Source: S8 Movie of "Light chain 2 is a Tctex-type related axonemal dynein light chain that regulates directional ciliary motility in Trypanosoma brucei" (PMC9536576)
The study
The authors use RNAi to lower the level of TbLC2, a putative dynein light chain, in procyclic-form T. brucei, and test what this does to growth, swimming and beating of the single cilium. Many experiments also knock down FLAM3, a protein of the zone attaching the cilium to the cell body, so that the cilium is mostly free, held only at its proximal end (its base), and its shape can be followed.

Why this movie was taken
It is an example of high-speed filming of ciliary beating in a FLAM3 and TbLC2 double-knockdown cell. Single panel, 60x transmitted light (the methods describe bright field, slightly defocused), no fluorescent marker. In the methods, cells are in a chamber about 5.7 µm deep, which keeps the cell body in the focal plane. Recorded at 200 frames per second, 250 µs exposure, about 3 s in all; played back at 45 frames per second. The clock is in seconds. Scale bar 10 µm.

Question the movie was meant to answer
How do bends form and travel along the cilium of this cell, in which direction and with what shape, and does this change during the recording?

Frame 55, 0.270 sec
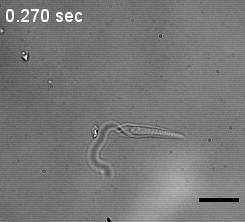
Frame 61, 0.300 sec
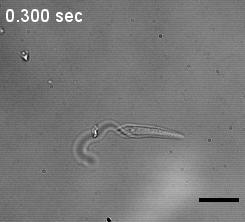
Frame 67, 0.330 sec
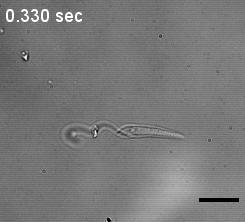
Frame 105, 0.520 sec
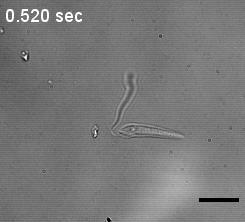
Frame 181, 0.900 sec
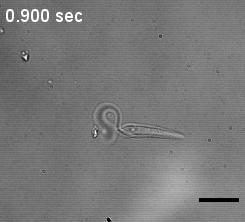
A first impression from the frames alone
All three entries into the tip-to-base beat start from one phase of the base-to-tip cycle, and that posture can lead either way. Seen: the switches after 1.29, 2.00 and 2.86 s each follow a hairpin reaching the tip, with the basal arch held and a hook still at the tip. At 0.255 s the cilium has a very similar shape to 1.280 s: basal arch, nearly straight shaft, distal bend and tip hook. At 0.255 s the distal bend then stays out and a reverse bend forms mid-shaft; at 1.290 s the distal bend moves baseward and the symmetric beat begins. The two exits look less alike: the arch was already erased near 1.56 s but held near 2.29 s. Inference: the cycle has a decision point, and whether the lingering tip curvature is shed or captured may decide the direction. Three events are too few to exclude coincidence.

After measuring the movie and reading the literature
Normal beat resumes after backward bend exits tip
In two trypanosome cells, all five returns to the normal tip-to-base beat that could be followed came after a large backward-travelling bend had run off the tip of the cilium, but two of seven such exits were not followed by a return, so the pose alone does not decide the direction.

The test this claim most needs, aligning many switches to beat phase in long recordings with and without TbLC2, cannot be run on the files supplied. What follows rests on five switches in two double-knockdown cells.

The cilium in S8 alternates between two ways of beating. In one, a large bend forms at the base, closes into a hairpin and runs to the tip. In the other, smaller bends start at the tip and run to the base. The first reader proposed that all three returns to tip-to-base beating start from one posture, that it can lead either way, and that the lingering tip hook may decide.

I fitted the centreline in every frame and followed curvature along it; there are no splices or drift. Five hairpins reach the tip. After the first two the beat stays base-to-tip; after the last three it turns tip-to-base. Direction scores agree at frames 67, 155, 267, 403 and 563. Against this, two weak negative scores (frames 19 and 195) fall inside base-to-tip bouts, the second beside poorly fitted overlapping shapes.

So the three entries share a stage, but every cycle passes through it, and the reader missed one of the two passages that did not switch. That the same shape can lead either way holds: switching and non-switching cycles match within 3-5 degrees (52/260, 145/266, 47/395). One posture for all three entries does not: the third is about 15 degrees or more from the rest and dwells about 25 frames, partly over a stuck particle.

The hook hypothesis fails, since tip curvature reverses in both outcomes. The proximal shaft swings away early in the two non-switching cycles and is held in the third and fourth, but the fifth cycle breaks that rule, and the swing may simply be the next base bend.

In S6, another cell, both resolved returns follow a hairpin leaving the tip, judged by eye. Together: five of five entries, five of seven exits. S7 and S9 cannot test it.

Much of this may be built in, as the tip is occupied until the hairpin has gone. The paper ends each reverse dwell at the next tip bend and fits smooth exponential dwell times (Fig 7F), without aligning to beat phase. Abstract searches found no report of phase-restricted entry, but only the source paper was opened. The order of events is seen; its cause is untested, and a shape-based decision is not shown.

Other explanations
(1) Near-tautology: a base-to-tip bout contains a hairpin and a return is scored only once a tip bend is seen, so a return must follow a hairpin exit. FOR: 5 of 5 S8 hairpins reach the stage; the paper's methods end a reverse dwell at the next tip bend. AGAINST: weaker base-to-tip bends occupy frames 55-90 and 150-185, when a tip train might have started and did not. About 45% as the main content of the claim; it overlaps with the best explanation.
(2) Hook capture versus shedding decides direction (first reader). AGAINST: the hook flips sign in both outcomes. About 10%.
(3) Coincidence. The interval is roughly 20% of a cycle of about 100 frames (my estimate by eye). Three of three by chance would be about 0.008, but the window was chosen after the fact and events within a cell are not independent; S6 adds two of two. About 10%.
(4) Projection or contact artefact: the distal cilium leaves focus and, in cycle 5, lies over a stuck particle near (95,131). It may explain the cycle-5 dwell (about 30%); it does not explain cycles 3 and 4, which are clear of the particle (about 10% overall).

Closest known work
Nearest paper opened: PMC9536576 (source; passages, Fig 7 and S1 Text). Same cells, same switches; it gives counts and dwell times. What is left as new: the order of events (return after hairpin exit, 5 of 5) and the two non-switching passages through a matching shape.
Abstract openings only, NOT opened: PMC7595685 (Leishmania switches between a symmetric tip-to-base and an asymmetric base-to-tip beat, with fixed polarisation), PMC6737910 (3D beating of T. brucei and Leishmania at 200 Hz), PMC12637542 (dynein contributions to Leishmania beat types), PMC5110981 (cAMP induces wave reversal in reactivated Leishmania), PMC10063217 (hysteretic curvature model for sperm). None of these openings mentions phase-restricted entry, but absence from an abstract is weak evidence, and older papers on trypanosomatid wave reversal may describe it.

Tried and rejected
First centreline fit doubled back along the cilium because the assumed length was too long; rejected. Second fit locked onto the clock text in hairpin frames; mask corrected. Forward and backward tracking angles agreed in only 12% of frames; the overlays mostly coincided away from the base, so I attribute this to whole-turn offsets and base loops, refitted with a leftward prior and ignored s < 0.25; I did not recompute the agreement. Tip-hook sign as a predictor: rejected. Shaft swing as a predictor: fits 4 of 5 cycles, fails in cycle 5. S7 and S9 as tests: rejected for resolution. Exits from the tip-to-base beat (near frames 320 and 467) were viewed but not analysed.

